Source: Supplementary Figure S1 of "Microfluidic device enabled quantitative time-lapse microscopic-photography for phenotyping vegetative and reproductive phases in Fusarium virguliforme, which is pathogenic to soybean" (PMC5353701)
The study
The authors build a 20-channel device of PDMS on a glass slide, place it on the motorized stage of a stereoscopic microscope, and use time-lapse photography to follow growth, germination and sporulation of the soybean pathogen Fusarium virguliforme.

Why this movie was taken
It belongs to the germination assay. Conidiospores were suspended in liquid and loaded at once into channels about 40 µm deep; fields holding one or two spores were chosen. The strain is probably wild-type Mont-1. The liquid in this movie is not stated: the assay used polyamine medium (spermine or spermidine), water or 1/3 potato dextrose broth. Single grey-scale panel, with no fluorescent marker described. In this assay photos were taken every 15 min for up to 24 h; no clock is printed. Scale bar 100 µm.

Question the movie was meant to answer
What visible changes, if any, does a conidiospore show after being placed in the liquid, when, and where on the spore?

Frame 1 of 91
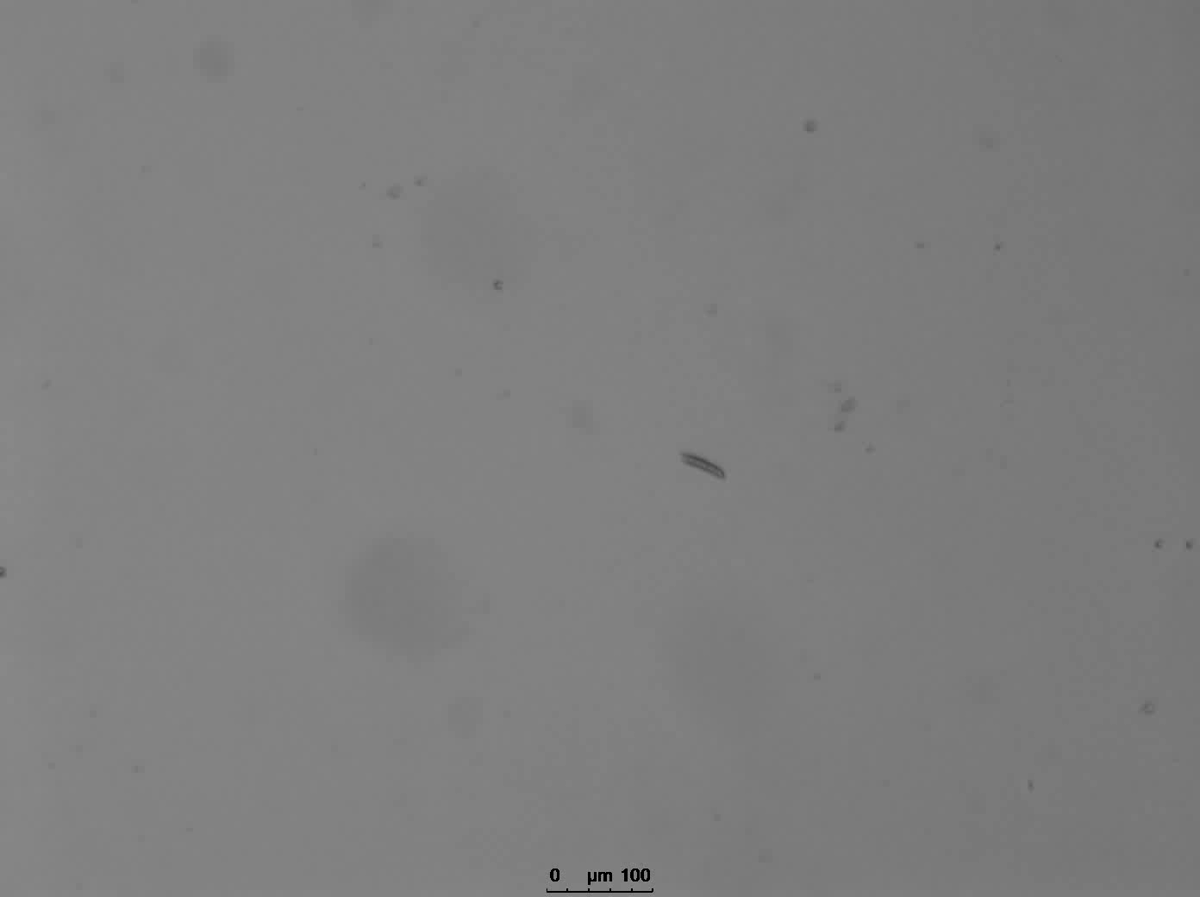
The system is a single asexual spore of *Fusarium virguliforme*, a resting package that must turn itself into a growing hypha. The lone conidium in the channel is slightly curved and roughly 45 to 50 µm long, which fits a macroconidium. In this species these spores are typically divided by septa into several cells, each able in principle to germinate, though the septa are not clearly resolved here. Contrast is unlabelled and comes from refraction at the wall, seen as dark edges along both flanks around a paler interior.

In other filamentous fungi, a wetted conidium takes up water, restarts metabolism and translation, and may swell. It then sets up a polar site where actin and secretory vesicles deliver membrane and wall enzymes, and turgor pushes out a germ tube. In *Fusarium* macroconidia this often begins at an end cell. Stored reserves can fuel the start, while outside nutrients usually sustain growth. The experiment asks whether, when and where this one breaks symmetry in a liquid we are not told.

For now the spore is ungerminated: both ends are blunt and no outgrowth interrupts its outline. Whether it is alive, or already active inside, cannot be judged from this frame. The scattered small specks lack a conidium's shape and are probably debris.

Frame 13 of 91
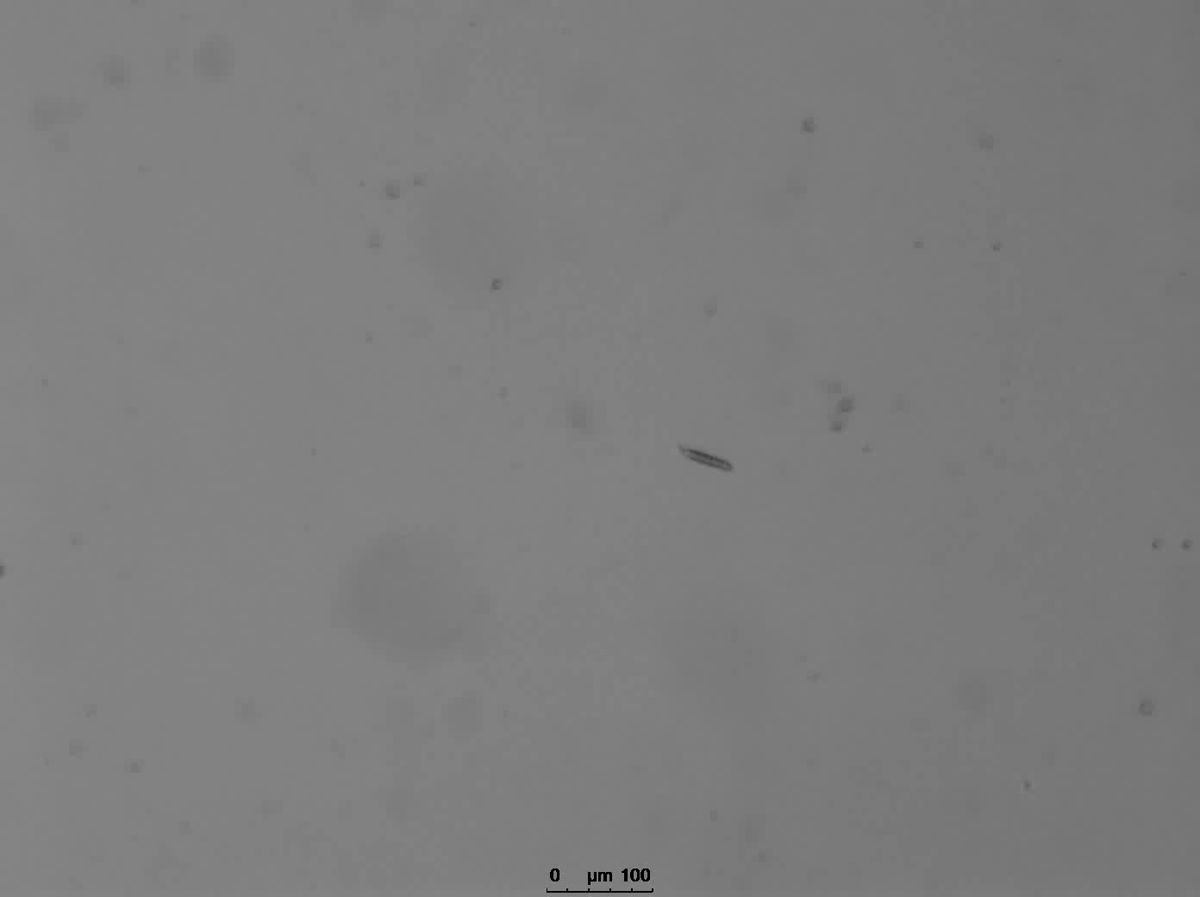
The conidium may be starting to break symmetry at one end, although a germ tube is not yet certain. Its projected length stays near 48 µm for most of the interval, then reaches about 56 µm, with most of the gain at the very end. The end facing away from the small particle cluster now tapers to a fine point where it was blunt. If this is growth, an end cell has probably polarised, with turgor extending wall softened and built by vesicles delivered to that tip. Swelling alone should widen the spore too, and no clear widening is seen.

The spore also pivots just before it lengthens, while nearby particles hold their places, so it is not firmly stuck down. A change in tilt or roll could therefore expose more of its length and a naturally pointed end. Continued extension from that tip would settle it. At the assay's 15 min interval, this is about 3 h after the first frame.

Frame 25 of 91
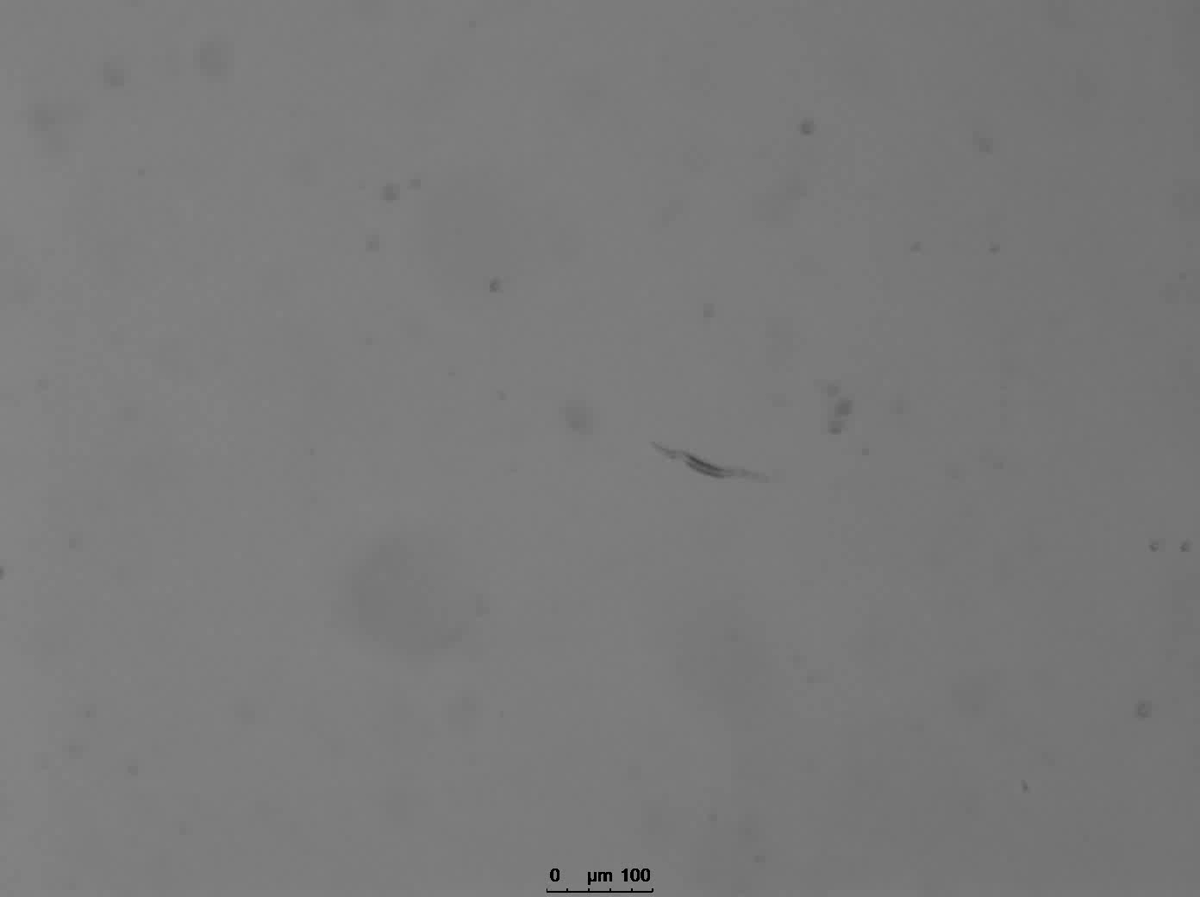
The conidium has germinated from both ends. Continued extension from the pointed tip settles the earlier doubt, since a change in tilt could not stretch the spore from about 55 to 125 µm end to end. The original body stays near 45 µm, so the new length is added at its poles. The end away from the particle cluster leads, and the opposite end follows with a clear taper by about frame 15, only about half an hour behind. By now the germ tubes project roughly 35 and 45 µm, so the later one has already edged ahead.

Probably each end cell set up its own polar site, with vesicles feeding wall and membrane to the tip while turgor drives it forward. If photos came every 15 min, each tip averages roughly 10 to 20 µm/h. The tube toward the cluster fades distally, perhaps because it is growing out of focus, which would make its projected length an underestimate.

As the tubes emerge, the nearly straight body becomes clearly bowed between about frames 14 and 17, and the spore then stops pivoting. It has probably rolled onto its side and been anchored, by its tubes or by adhesion. Two tubes let one spore explore in opposite directions; whether reserves or the liquid fuel them is unknown.

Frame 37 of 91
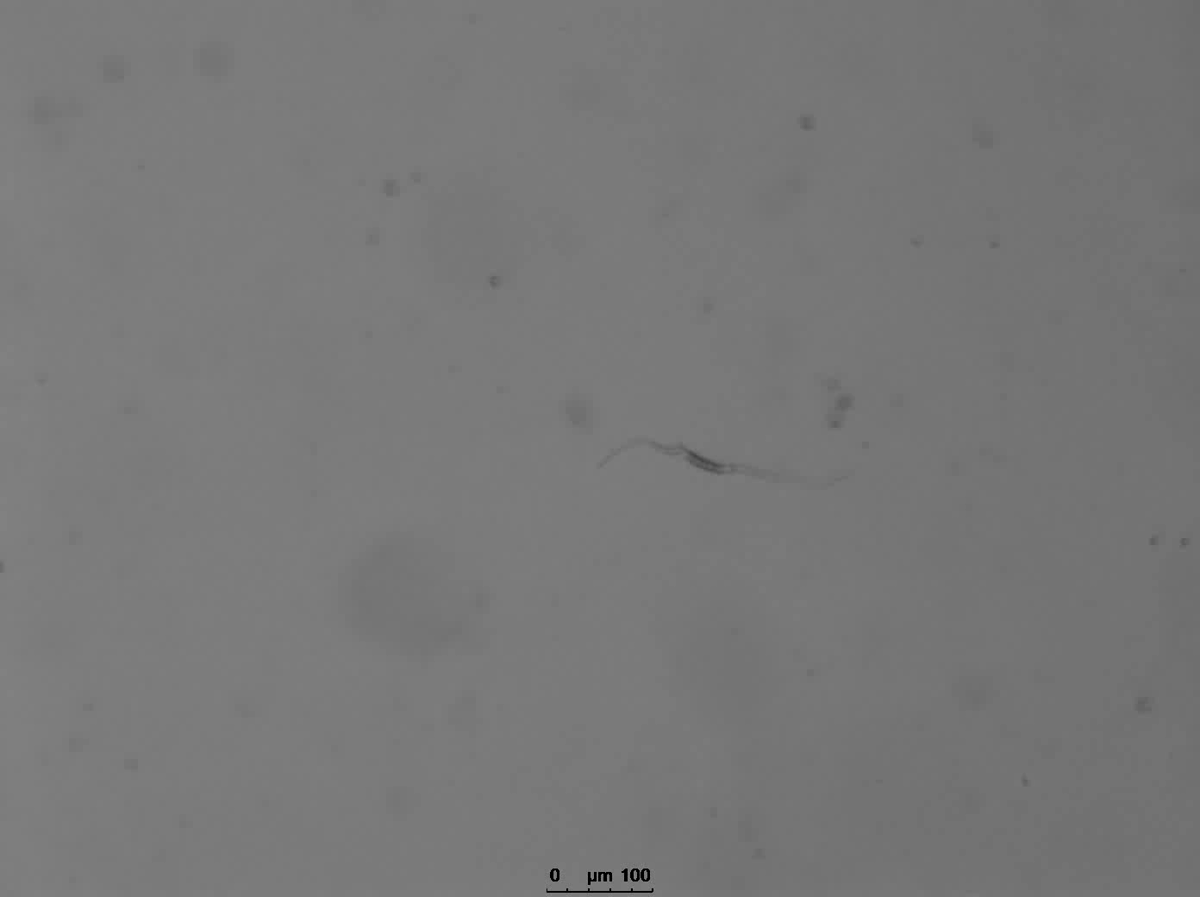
The germlings' two tips have settled into sustained polar growth, and together they have outgrown the spore that made them. From frame 25 to 37, the tube away from the particle cluster lengthens from roughly 35 to 85 µm and the one toward it from roughly 45 to 120 µm, so the later starter now leads. At the assay's 15 min interval, the tips average about 15 to 25 µm/h, faster than before, perhaps because a longer tube can feed more vesicles to its apex.

The trailing tube begins to curve around frame 31. Its bend then stays at about the same distance from the spore while the tip moves beyond it, which fits wall being added at the apex. In other filamentous fungi, a shift of the Spitzenkörper, the apical vesicle cluster, turns the tip; contact with a channel surface could also deflect it.

The spore body neither lengthens nor clearly widens, and no branch is visible. What fuels this growth remains unresolved.

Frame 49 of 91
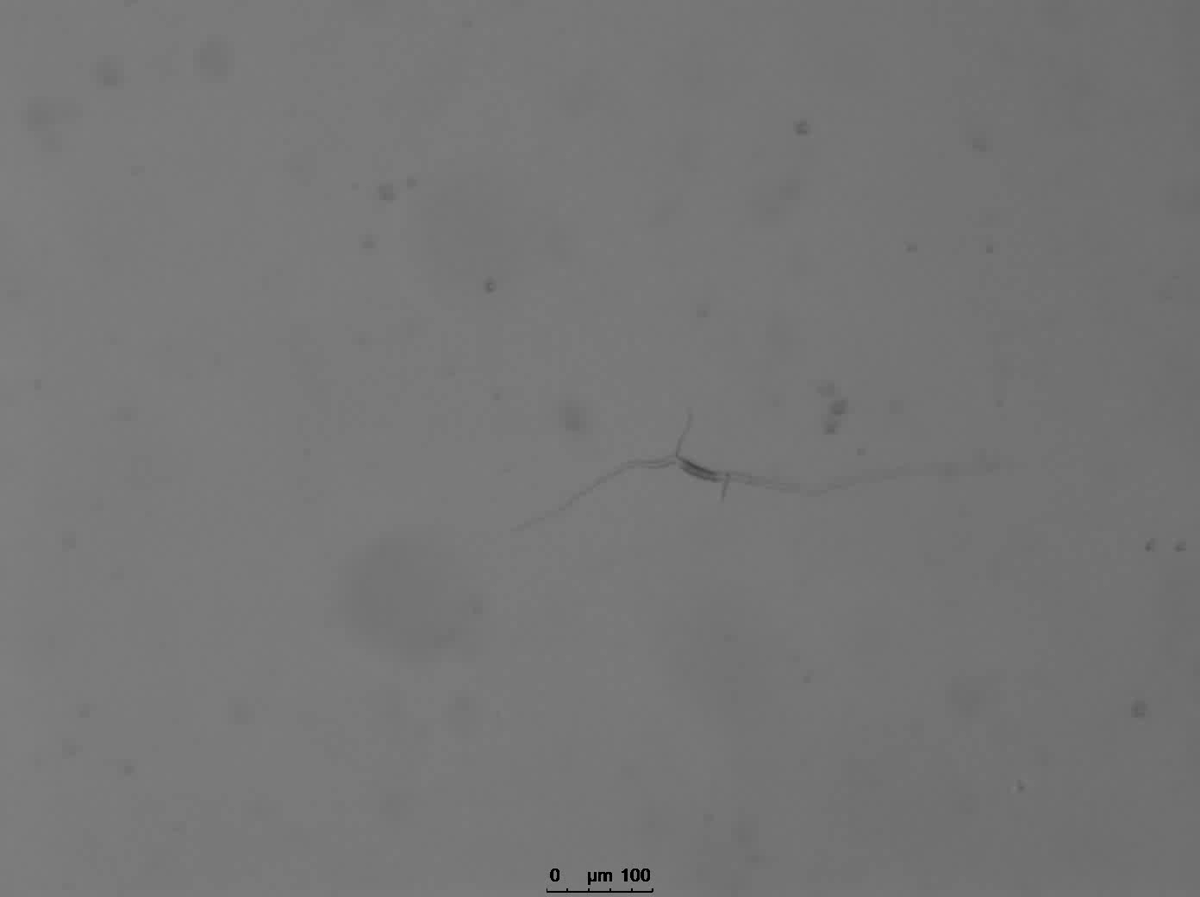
The germling has gone from two growing tips to four, opening a new polar axis at each end of the spore while both original tubes keep extending. One side outgrowth rises beside the older tube's base by about frame 39, where a slight shoulder at frame 37 may have been its start. The other follows near the opposite end by about frame 43. They now reach roughly 45 and 25 µm, on opposite flanks. Each is either a second germ tube from an end cell or a branch from the tube's base; unresolved septa prevent a choice.

The main tubes reach about 170 and 260 µm. At 15 min per frame, they grew roughly 30 and 45 µm/h, faster again, so the new sites have not visibly starved them. Probably, vesicle and cytoplasm production now exceeds what two apices can use; in other fungi, such surplus favours branching.

New hypha totals about ten spore lengths. This leans toward outside nutrients, though vacuoles can fill tubes cheaply.

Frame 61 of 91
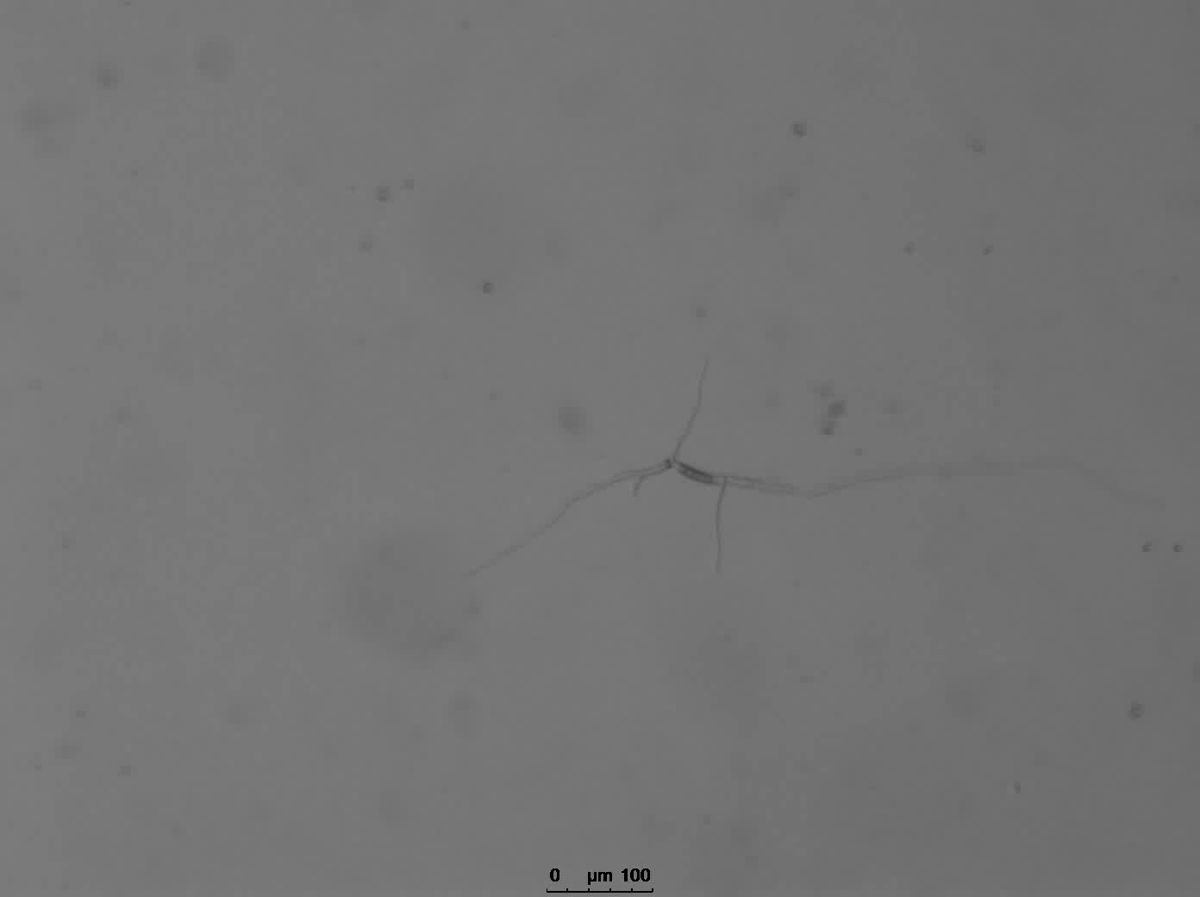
The germling is now branching from its hyphae as well as its spore ends. A new outgrowth appears by about frame 57 on the older tube, some 30 µm from the spore, and reaches roughly 20 µm. At that distance it must be a lateral branch, where the tube has built a new vesicle-fed apex behind its tip; in other fungi these often form near septa, unresolved here.

The two earlier side shoots persist as growing hyphae, now about 100 and 85 µm. The older tube reaches about 220 µm but slows to roughly 15 to 20 µm/h, while the opposite one passes 400 µm at about 50 µm/h. Perhaps the older tube's apex shares supply with its neighbouring branches, although a tip leaving focus would also look slow.

Total hypha rises from about 500 to 850 µm, nearly 20 spore lengths, strengthening the case for outside nutrients. A dark dot at the older tube's base could be a septum or simply a focus change.

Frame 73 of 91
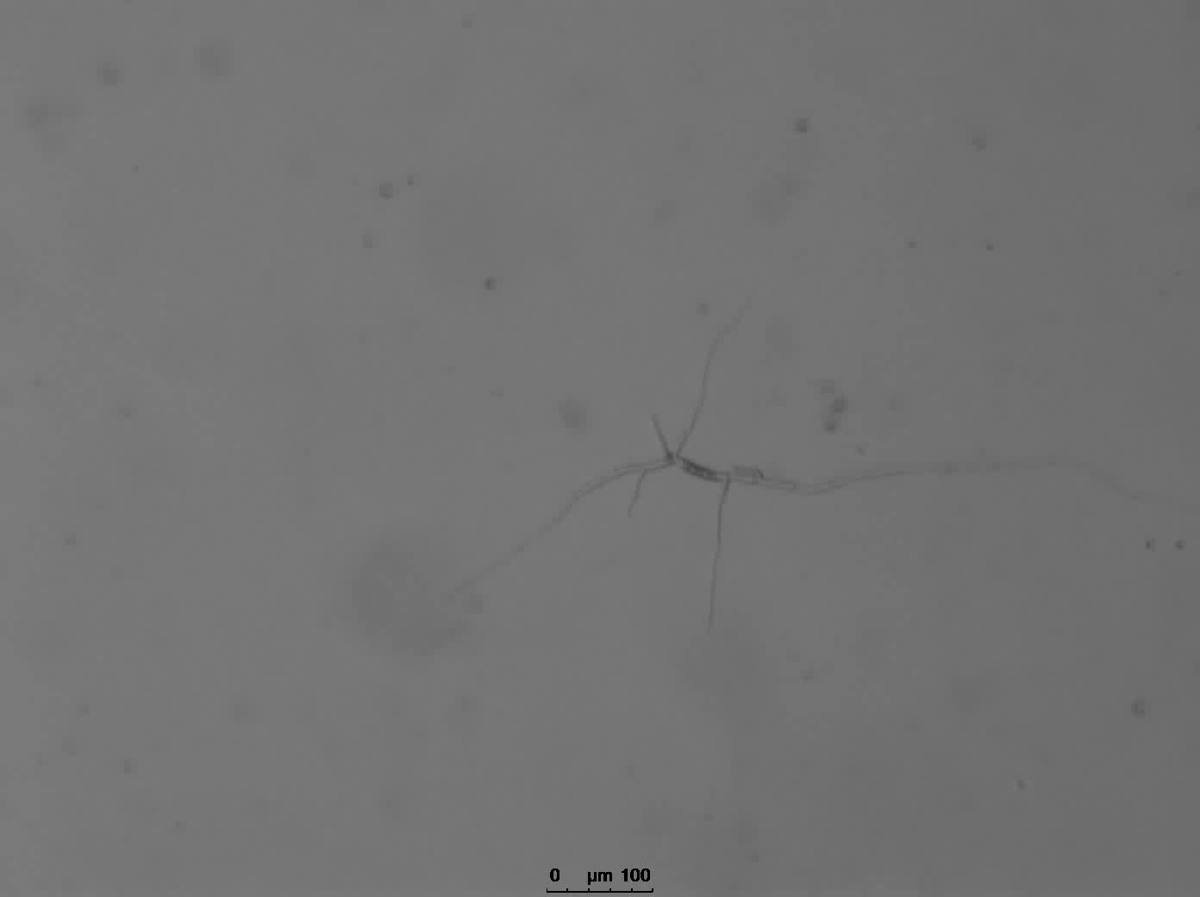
The germling keeps adding growing tips close to the spore while its older hyphae extend, which moves it from exploring outward towards filling in around its origin. A new side shoot emerges from the dark dot at the older tube's base at about frame 67 to 69 and reaches roughly 40 µm. That dot, noted earlier as a septum or focus effect, may instead have been this apex budding toward the viewer.

A second outgrowth appears by about frame 64 along the opposite tube, some 40 µm from the spore. It starts as a short oblique spur, then from about frame 69 bends and grows back alongside its parent toward the spore, reaching roughly 35 to 40 µm. Probably its apex was turned soon after emerging, perhaps by contact with a channel surface.

The two early side shoots reach about 160 and 145 µm at a steady 20 µm/h or so, and the lateral branch doubles to about 40 µm. The older tube gains only about 30 µm, though its faint tip may be underestimated. The longest tube has left the field, so total hypha is at least 1,100 µm. New apices arise while most others keep growing, so supply probably still exceeds what existing tips use.

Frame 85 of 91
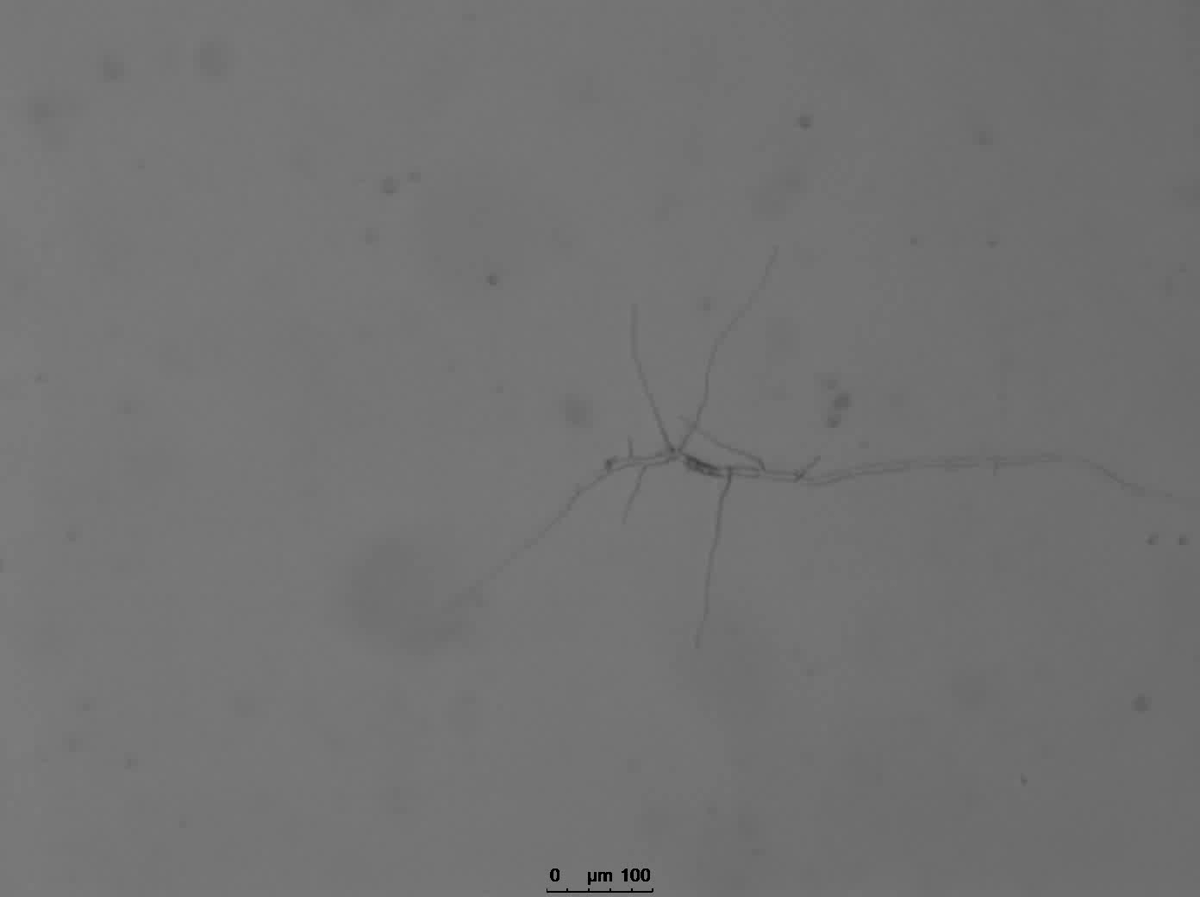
The germling is shifting growth from its first axis to younger branches around the spore. The shoot from the dark dot at the older tube's base lengthens from about 40 to 140 µm, roughly 35 µm/h at 15 min per frame. The older tube shows no clear advance, though its tip is faint. The early side shoot near the opposite end gains only about 20 µm and stops by about frame 79, while the one beside the older tube slows almost to a halt at about 210 µm.

The branch that turned back toward the spore lengthens to about 100 µm. It meets an earlier side shoot by about frame 82 or 83 and projects roughly 20 µm beyond it by frame 85. *Fusarium* hyphae can fuse, but one passing over the other looks the same here.

New dark dots appear on the opposite tube by frame 76 and the older tube by frame 78. The first becomes a roughly 25 µm branch and the second a small bud, supporting dots as apices emerging partly toward the viewer. Another short branch rises nearby from about frame 82, and a first stub shows far out on the longest tube at frame 85. Mature segments are probably establishing new vesicle-fed tips, perhaps behind septa; no spore formation is visible.

